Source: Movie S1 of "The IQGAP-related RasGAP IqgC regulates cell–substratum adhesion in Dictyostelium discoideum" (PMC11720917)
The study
The authors ask whether IqgC, an IQGAP-related protein with RasGAP activity, has a role in how Dictyostelium discoideum amoebae attach to a surface and move. They use mutants, tagged proteins, detachment and migration assays, microscopy and biochemistry.

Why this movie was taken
It is part of the basic description of where IqgC is found in the cell. A wild-type (AX2) vegetative cell expressing YFP-tagged IqgC (shown in yellow) migrates freely on a glass-bottom dish, with no stimulus described. It is imaged by TIRF microscopy with penetration depth set to 100 nm, so only fluorescence close to the glass, at the ventral side of the cell, is seen. Single panel; one frame per second; printed clock in min:s, from 00:00 to 06:38. Scale bar 10 µm.

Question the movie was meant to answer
How is YFP-IqgC distributed at the ventral surface of a migrating cell, and does that distribution change over time?

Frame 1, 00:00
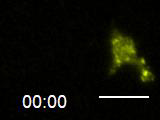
A vegetative Dictyostelium amoeba is holding the glass through an irregular ventral contact, with YFP-IqgC spread across it unevenly: a diffuse layer covers the main area, roughly 5 by 7 µm, and brighter puncta stand out within it and near its edges. A thin bridge connects this area to a smaller outlying contact that carries the brightest spot, and a fainter projection leaves the other side. The outlying contact could be a retracting tail or a lateral pseudopod; one frame cannot show which way the cell is moving.

From other work, these amoebae crawl by actin-driven protrusion at the front and myosin II contraction at the rear, while gripping the surface through small, short-lived adhesions. They lack canonical integrins but use integrin-like Sib proteins, talin and paxillin, and form actin foci on the ventral side. IqgC resembles IQGAPs but acts as a RasGAP, switching Ras off, and is known from macropinocytosis.

The movie asks whether IqgC gathers at particular ventral sites, and how long it stays there. The puncta are possible adhesion-related assemblies, but no adhesion marker is present. Because TIRF excitation fades within about 100 nm, a bright spot could also mean membrane pressed closer to the glass, so persistence and position will matter.

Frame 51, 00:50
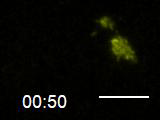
The amoeba is pulling in its rear and planting a new front, which settles the earlier question: the outlying contact was a retracting tail. It narrows to a tapered strand within about 17 s, its tip advances some 3 to 4 µm, and it is merged into the main contact by 00:50. The bright YFP-IqgC spot at the tip holds nearly still for that first phase, then moves inward about 2 µm with the tip and pauses again from about 00:33 to 00:42. It slides rather than fading in place, as if one grip slipped or was replaced by its neighbour; myosin II contraction probably supplies the pull.

On the opposite side, faint specks at 00:42 become a separate patch about 3 µm wide by 00:50. The dark gap suggests that a pseudopod reached out above the glass and then touched down. IqgC is thus present early in the new contact, though mostly diffuse.

One punctum near the leading corner of the main contact, by contrast, stays almost fixed on the glass for the whole 50 s while the outline changes around it. That is what an adhesion site would do, although a spot of locally closer membrane remains possible.

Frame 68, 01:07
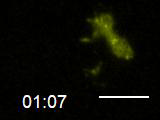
The amoeba secures its new front and starts a second attachment to one side. A thin bridge joins the front patch to the main contact at about 00:56 and widens into a neck, while the front spreads to roughly 4 to 5 µm with spiky, filopodium-like edges. The ventral membrane is probably settling onto the glass behind the pseudopod. YFP-IqgC fills this new contact mostly diffusely, with a distinct punctum visible in it by 01:07.

The persistent punctum has barely moved over the glass and now sits inside continuous contact, so it does not depend on being at an edge. Another holds near the rear margin while the tail tip shortens by about 1 µm, consistent with a late-releasing grip.

From 01:01, faint specks about 5 µm to the side brighten into a small patch, and a short streak lands beside the front. These are probably touchdowns of another pseudopod, although TIRF cannot show the cell body linking them.

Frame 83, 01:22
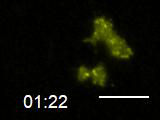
The amoeba turns its side touchdown into a substantial new foothold, while the older front stops advancing. The small patch of 01:07 fills in as a wedge by about 01:14. A second lobe then grows outward beside it, and by 01:22 the pair spans nearly 6 µm, still split by a narrow gap where the membrane probably arches off the glass. Actin-driven spreading of a lateral pseudopod would fit this, though its link to the main contact remains out of TIRF range.

YFP-IqgC puncta mark this foothold early. The bright spot in the outer lobe is there by 01:12 and stays fixed while the lobe spreads around it, as expected of an early anchoring site; a local close membrane contact could look the same.

The older front loses its spiky projection and its edge recedes by under 1 µm, though its puncta and the longer-lived one behind them hold position. The side streak joins it by a thin bridge. The rear barely moves, so the cell is adding grip without yet shifting its footprint.

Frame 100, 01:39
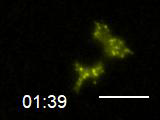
The amoeba reshapes its side foothold from broad lobes into narrow arms held at fixed points. The outer lobe puts down a thin arm extending about 2 µm within 3 s, and by 01:28 a second one at its opposite corner. That speed suits filopodium-like protrusion, or an already extended process touching down. Meanwhile the broad sheets of contact withdraw, especially along the inner lobe's edge, and the gap between the lobes partly closes.

YFP-IqgC puncta outlast this loss of area. The bright spots flanking the gap stay put throughout, new ones stand out along the arms, and one spot remains nearly isolated as the inner lobe recedes from it. Membrane lifting between persistent attachments would explain this, and it strengthens the adhesion-site reading, though pinned membrane would also stay bright in TIRF.

The older contact loses its side streak, narrows at the waist and pulls its front margin back by nearly 1 µm, while its rear corner tapers. The cell is probably shifting its grip toward the side foothold, but has not yet released the older one.

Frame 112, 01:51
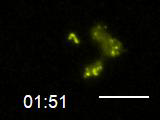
The amoeba is giving up much of its side foothold and putting down a new contact out to the side of its older front, which weakens my earlier guess that grip was shifting to the side foothold. The two outer arms shorten from 01:41 and are gone by about 01:49, taking the outermost YFP-IqgC puncta with them. The bright spots flanking the old gap hold nearly still, so some sites outlast the withdrawal while others release within seconds.

At 01:47 a small bright arc appears about 3 µm from the older front, and by 01:51 it is roughly 2.5 to 3 µm long and far brighter than the diffuse layer under the main contact. Unlike earlier touchdowns, it is concentrated along a curved band. It could be the edge of a landing pseudopod or part of a macropinocytic cup, given IqgC's known role there; TIRF cannot separate these.

The older contact becomes smoother and loses many puncta, probably as membrane loosens from the glass. Its rear spike retracts by nearly 2 µm, while the puncta just inside persist.

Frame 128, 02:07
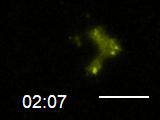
The amoeba tries two new contacts and lets both shrink to faint remnants, leaning for now on its established ones. The bright arc shortens to a bar by 01:54 and a small patch by 01:56, then dims to faint specks that are still there at 02:07. A second spot appears beyond the older front at about 01:57, peaks by 02:00 and by 02:05 leaves only a faint speck near where it landed. These look like pseudopod touchdowns that had not matured. YFP-IqgC peaks within seconds of landing in each, but its loss could mean protein departure or membrane lifting. The arc's collapse without forming a visible ring gives no support to the macropinocytic cup idea, without excluding it.

The side foothold loses its outer puncta, including one that had flanked the old gap, and keeps one strong spot. Its faint link to the older contact becomes a continuous neck, probably because the intervening ventral membrane settled onto the glass.

Near the tapering rear, the puncta thin out to mainly two bright ones, which hold their positions on the glass. Such selective loss around fixed survivors fits adhesion sites with differing lifetimes.

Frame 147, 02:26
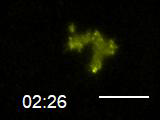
The amoeba turns the faint specks left by the arc into a new front joined to the older contact. A bridge links them by about 02:13 and forms a continuous band by 02:16. After partly breaking up near 02:23, the outer part fills in within 3 s as a patch nearly 3 µm wide, with a separate touchdown just beyond it. Such halting growth suggests a pseudopod whose underside repeatedly lifts and settles, probably with renewed actin-driven spreading.

One isolated YFP-IqgC punctum at the outer side of those specks stays fixed throughout, brightens by 02:23 and is then enclosed by the spreading contact. A small attachment that holds until the membrane settles around it would explain this, although TIRF alone cannot exclude a pinned close contact.

The side foothold keeps its strong, stationary spot while its neck widens. At the rear, the tip blunts by under 1 µm; its outermost punctum dims while others appear further in, suggesting site turnover rather than sliding.

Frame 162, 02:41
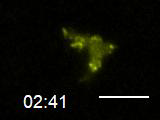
The amoeba keeps probing from its front and from the side foothold while its original rear loosens. The touchdown beyond the new front grows to about 2 µm across by 02:31 and joins it by 02:34. It then pushes outward and thins, leaving by 02:41 a narrow streak about 1.5 µm beyond its starting point. The membrane behind the tip probably lifted as the pseudopod extended. YFP-IqgC stays bright at that tip and along the front's inner margin, even as the front loses area.

At the side foothold, a faint, diffuse contact appears by 02:34 about 2 µm outside the edge and becomes a strand reaching the foothold by 02:41. It lacks bright puncta, so it is probably a new protrusion just coming within TIRF range. A second strong punctum emerges there beside the long-lived bright one, so this foothold is gaining sites rather than losing them.

The original rear thins late, its neck narrowing and its puncta reducing to mainly one. That spot remains fixed, again outlasting the surrounding contact as an adhesion site would.

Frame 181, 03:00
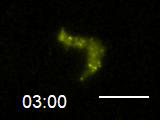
The amoeba finally lets go of its original rear while keeping two attachments ahead of it, the consolidating front and the side foothold. The rear's last YFP-IqgC punctum is strong at 02:44, faint by 02:50 and gone by 02:57. It fades in place while the neck withdraws about 2 µm, as expected if the site disassembled or its membrane lifted, rather than being dragged inward.

The front's narrow streak broadens from about 02:50 and its link to the main contact fills in, giving a continuous arm nearly 6 µm long. Its tip gains only about 1 µm, so this is mostly ventral membrane settling behind an existing pseudopod. A punctum appearing in the link by 02:47 stays fixed as contact spreads around it.

The strand beyond the side foothold, which first lacked bright puncta, shows a weak one near its tip from 02:44. That spot brightens without moving while the strand fills in, suggesting a new anchor, though close membrane contact could look the same. A faint speck about 2 µm past it at 02:50 is lost within seconds, probably a failed touchdown. The foothold's two stronger puncta persist.

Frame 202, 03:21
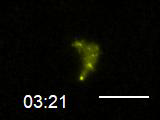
The amoeba gives up the front it had just consolidated, so of its two leading attachments the side foothold is now the better held. The long arm withdraws by about 3.5 µm, mostly after 03:07. Its bright YFP-IqgC punctum stays fixed as the tip recedes to it, dims at 03:18 and is no longer distinct by 03:21, again a site that outlasts the membrane around it. A faint touchdown about 2 µm beside the arm appears by 03:10, shifts toward the cell as a streak and is lost by 03:21, probably a pseudopod that failed to anchor.

At the side foothold, the punctum at the strand tip stays in place and brightens strongly, mainly from 03:07 to 03:14, while the strand behind it narrows. That local rise favours IqgC accumulating at a maturing or loaded adhesion, though tighter membrane contact there could contribute. The two older puncta nearby merge into a short bar, then mainly one spot, while the trailing flank, where the original rear was released, retracts by about 1 µm more.

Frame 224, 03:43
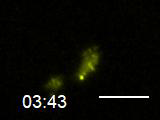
The amoeba turns onto a new course: it releases its old front and sets down a new contact beyond the side foothold's strand, roughly 50° from the abandoned arm and still away from the released rear. Faint specks appear there by 03:28 and fill in from 03:36 to a patch about 3 µm wide, separated from the strand tip by roughly 3 µm of dark gap. A pseudopod arching above the glass probably links them, although TIRF cannot show that link or strictly exclude another cell. YFP-IqgC is mostly diffuse in the patch, with only weak local brightening so far.

The old arm fades and withdraws, mainly between 03:28 and 03:36, leaving a dim speck near its former tip that is gone by 03:43. The contact behind it then narrows and dims, consistent with detachment of the end that is now trailing.

The strand-tip punctum stays fixed and is at its brightest by 03:43, while the strand behind it widens. It now lies between the body and the new foothold, where an anchor could support the advance. The short bar of IqgC further in also persists.

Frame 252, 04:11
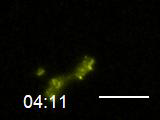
The amoeba commits to its turn: the distant foothold becomes joined to the older contact, which makes my alternative of a second cell unlikely. A second lobe appears beyond the foothold by 03:48 and merges with it by 03:52, probably a pseudopod still extending, though the printed clock hides its far edge. From about 03:55 a bridge fills the gap and is continuous by 04:02, then dims slightly by 04:11 as its membrane probably lifts again. The bridge carries only diffuse YFP-IqgC, whereas the foothold gains two or three bright spots around a dimmer centre that hold position, as young anchors would.

The trailing end, where the abandoned arm was based, retracts by nearly 2 µm, mainly between 03:52 and 04:02, and narrows. The strand-tip punctum stays fixed but loses about half its brightness, so it may be disassembling or its membrane loosening; the IqgC bar further in persists.

A faint speck at 04:02, about 3 µm beside the foothold, grows into a 1.5 µm patch by 04:11, probably another pseudopod touching down.

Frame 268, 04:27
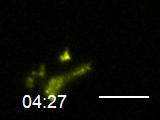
The amoeba extends its attachment in two directions while shrinking the older contact, so the turn continues without yet settling on one front. The bridge refills by 04:19 and widens, probably as ventral membrane settles again. The older contact then narrows from about 2.5 µm to a strand near 1 µm wide, consistent with detachment of the trailing end. The strand-tip YFP-IqgC punctum, which sits where the bridge meets it, is gone within 3 s of 04:11 after about 90 s at one spot, a quick release or membrane lift at the end of its slower dimming. Several smaller puncta remain along the thinning strand.

Beyond the foothold, the small side patch stretches and breaks into specks, and a second touchdown appears at 04:14 and grows. Together they form a discontinuous arc, which would fit the uneven underside of a broad pseudopod.

Beside the older strand, a faint speck at 04:22 becomes a patch about 2 µm wide by 04:27, the brightest contact in view. Earlier touchdowns, apart from the 01:51 arc, were mostly more diffuse, so IqgC may be concentrated here, though tighter membrane contact could also explain it. It is probably a lateral pseudopod; its link to the cell is out of TIRF range.

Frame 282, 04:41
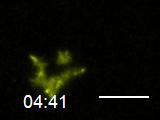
The amoeba knits its scattered touchdowns into a continuous front and grows an arm from it. The arc of specks joins the foothold within about 2 s and is filled in by 04:32, which supports the idea that they were parts of one pseudopod's uneven underside. From 04:28 a hair-thin process appears at the end of the arc nearest the lateral patch, reaches about 2.5 µm by 04:32, then gains little length but thickens and brightens from 04:36. This would fit a filopodium that touched down first, with the protrusion settling along it, while the contact's outer flank withdraws into spikes. A faint touchdown beyond that flank, seen from about 04:31, is lost within several seconds.

A bright YFP-IqgC punctum at the foothold's margin stays fixed throughout, as an anchor would.

The lateral patch dims sharply between 04:29 and 04:32, then spreads to nearly 3 µm. Its summed signal falls by about 40% before the spreading begins, so the early brightness was a transient rather than IqgC being diluted over a larger area: either brief enrichment or initially tight contact. Its link to the cell remains unseen.

The older strand retracts about 1 µm, ending at a punctum that holds its place.

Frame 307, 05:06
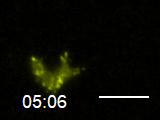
The amoeba joins its lateral patch to the older strand, confirming it as a pseudopod of this cell, but does not keep the broad contact. The gap between them closes between 04:49 and 04:54, probably as intervening membrane settles onto the glass. The outer part then narrows to a forked tip by 05:06. Two YFP-IqgC puncta distinct there by 04:49 stay almost in place and end up at the two prongs, as expected if adhesion sites resist withdrawal.

The older strand dims and shortens late, leaving its tip punctum as a faint isolated speck: this grip outlasts the contact around it but is weakening.

On the opposite side, the arm barely lengthens but widens to about 2 µm, while a speck nearly 3 µm beyond its tip is lost by 04:58, probably a failed touchdown. The foothold's lower margin recedes by about 1 µm, and nearby fixed puncta brighten markedly by 05:06. The diffuse layer around them does not brighten similarly, favouring local IqgC accumulation, though tighter contact remains possible.

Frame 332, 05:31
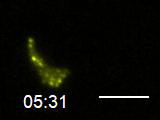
The amoeba carries its front forward beyond the arm while releasing the opposite side, so after its turn it now bends again, along the arm. A faint contact lands nearly 4 µm past the arm tip at about 05:07, brightens by 05:14 and is joined to it by a strand that fills in by 05:23. Its outer end hardly advances after landing, so a pseudopod probably reached out above the glass and its underside then settled. The diffuse YFP-IqgC patch resolves into two small puncta by 05:31, possibly young adhesions.

The arm's former tip punctum stays fixed and brightens as the arm behind it narrows by about half, so it now lies within the advancing process. This fits a retained, perhaps reinforced, anchor, though closer membrane remains possible.

The lateral fork withdraws almost entirely by 05:14; one prong's punctum lingers in place as a fading speck until about 05:20, so its resistance was brief. The older strand also retracts by about 2 µm, while bright puncta at the rear margin hold position.

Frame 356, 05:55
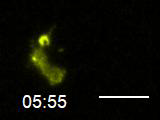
The amoeba abandons its newest forward strand and builds a compact, IqgC-rich ring about 3 µm to its side. The strand fades mainly between 05:39 and 05:43, and its two puncta dwindle to faint specks, so these possible young adhesions did not mature, although the cell is still trying footholds on the same advancing side.

A faint speck at 05:43 becomes a streak by 05:47. At its inner end a bright arc appears by 05:51, and by 05:55 it is a nearly closed ring about 2 µm across, rivalled in brightness only by the lateral patch at 04:29. The main contact is far dimmer, so close membrane alone is unlikely to explain it. This is probably a macropinocytic cup near the glass: in other work IqgC coats such cups from the first membrane patch until closure (PMC10806400). A ring-shaped actin structure or pseudopod edge remains possible, and uptake is not shown. A separate small speck beside the cell, present from about 05:41, stays fixed.

The old arm-tip anchor stays fixed while contact widens around it. The rear puncta dim and the rear corner recedes, suggesting loosening grip there.

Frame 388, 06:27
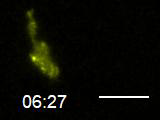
The amoeba dismantles its IqgC ring and turns its site into ordinary ventral contact, then lays down a new arm beyond it. By 06:00 the ring's hollow fills in at nearly unchanged outer diameter, and by 06:06 the disc has dimmed well below its peak, on the way to diffuse YFP-IqgC with one small punctum, and is joined to the main contact. Such brief enrichment fits a macropinocytic cup closing and losing its coat, since IqgC is known to leave only after closure (PMC10806400), but also a transient actin structure or membrane flattening onto the glass; no vesicle is seen leaving.

A touchdown about 6 µm past the ring, first faint at 05:58, weakens, then spreads back toward the cell from about 06:12 and connects by 06:27. Its tip barely advances meanwhile, so a pseudopod's underside is probably settling. A side touchdown at 06:09 to 06:11 is lost by 06:22. The streak beside the ring and the small fixed speck near the cell, about 40 s old, also disappear around then.

The old arm-tip anchor stays fixed, and new flank puncta hold from about 06:11, while the rear retracts about 1 µm, mostly late, consistent with selective detachment.

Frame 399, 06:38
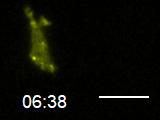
The amoeba converts its new arm into a broad front while pulling in the opposite end, so by the end of the movie advance and rear release are coordinated along one axis. The narrow link behind the arm roughly doubles in width, mainly from 06:31, while the tip gains only about 1 µm; ventral membrane is probably settling behind the pseudopod. A speck beside the arm at 06:31 grows into a patch about 1.5 µm wide and reaches the widened contact by 06:38, probably a second lobe touching down.

The rear corner retracts by just over 1 µm, mostly after 06:31, consistent with myosin II contraction. The brightest YFP-IqgC punctum stays fixed at the flank, and the trailing margin recedes to a row of puncta, with one distinct at the shrinking corner. A punctum midway along the arm also holds as contact widens around it.

Across the movie, IqgC thus combines a diffuse ventral layer with stationary puncta lasting seconds to minutes. This fits adhesion sites, but proof needs an adhesion marker.

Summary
A vegetative Dictyostelium amoeba crawls by repeatedly testing the glass with pseudopods, keeping some contacts and releasing others. In other work, actin drives such protrusion, myosin II retracts the rear, and small non-integrin adhesions provide grip; none is labelled here. The cell pulled in a tail and planted a front by 00:50, then set down a side foothold at about 01:07. A contact beside the front dwindled by 02:07 and regrew into a new front by 02:26. The original rear let go by 02:57, and the new front was given up after about 03:07. The side foothold was kept: the cell turned roughly 50° from the abandoned front and advanced past it, joining a distant foothold by 04:02. It then bent again along an arm built by 04:41, made a transient IqgC-rich ring at 05:55, and ended with front spreading and rear retraction coordinated (06:27–06:38). The centre of its ventral contact moved about 18 µm overall along this zigzag. YFP-IqgC formed a diffuse ventral layer with brighter puncta, many of which stayed fixed on the glass while contact spread or withdrew around them.

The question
YFP-IqgC is distributed unevenly at the ventral surface, and its distribution changes over seconds. A diffuse layer accompanies most contacts, with puncta inside them, at margins and at retracting tips (00:00, 01:51, 03:21, 06:38). Individual puncta appear, brighten, hold position and fade: the strand-tip punctum appeared by 02:44, peaked near 03:42, had halved by 04:11 and was gone by 04:14. Not all are fixed: the first tail's bright tip slid about 2 µm inward. Brighter patches, arcs and a ring are rarer and brief (01:51, 04:29, 05:55). The movie therefore answers the descriptive question clearly for one cell. Alone, it answers only partly what the puncta are, because closely apposed membrane could look similar. Companion movies of the same study strengthen the adhesion reading: YFP-IqgC and paxillin B puncta coincide closely, the match with an actin reporter is weaker, and a paxillin B-null cell shows a far more uniform IqgC layer. These are single examples.

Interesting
First, puncta have very different lifetimes: some vanish within seconds, while the strand-tip site lasted about 90 s and the arm-tip anchor about 2 min, to the end. Ventral actin dots average 15–20 s, whereas paxillin B marks long-lived stationary foci (PMC9197732), so the durable puncta look more like paxillin sites. Paxillin adhesions that also contain vinculin last longer (PMC12340833); perhaps the durable IqgC puncta do too. I am fairly confident of the lifetimes, less of the cause; co-imaging with vinculin and a membrane marker, plus traction force microscopy, would test it.

Second, an IqgC ring about 2 µm across formed between 05:51 and 05:55, filled in by 06:00 and was clearly dimming by 06:06; a lateral patch flared as brightly and dimmed within seconds at 04:29. These may be macropinocytic cups near the glass or transient actin structures. I am moderately sure that IqgC was enriched, but unsure of their identity; an actin reporter, an active-Ras reporter and fluid-phase dextran, imaged in TIRF and confocal, would distinguish these.

Third, new contacts often start as separate touchdowns, sometimes brightest early, and many fail. Early IqgC might influence Ras activity and foothold survival. This is speculative; compare touchdown survival in iqgC-null cells and cells rescued with wild-type or GAP-dead IqgC.

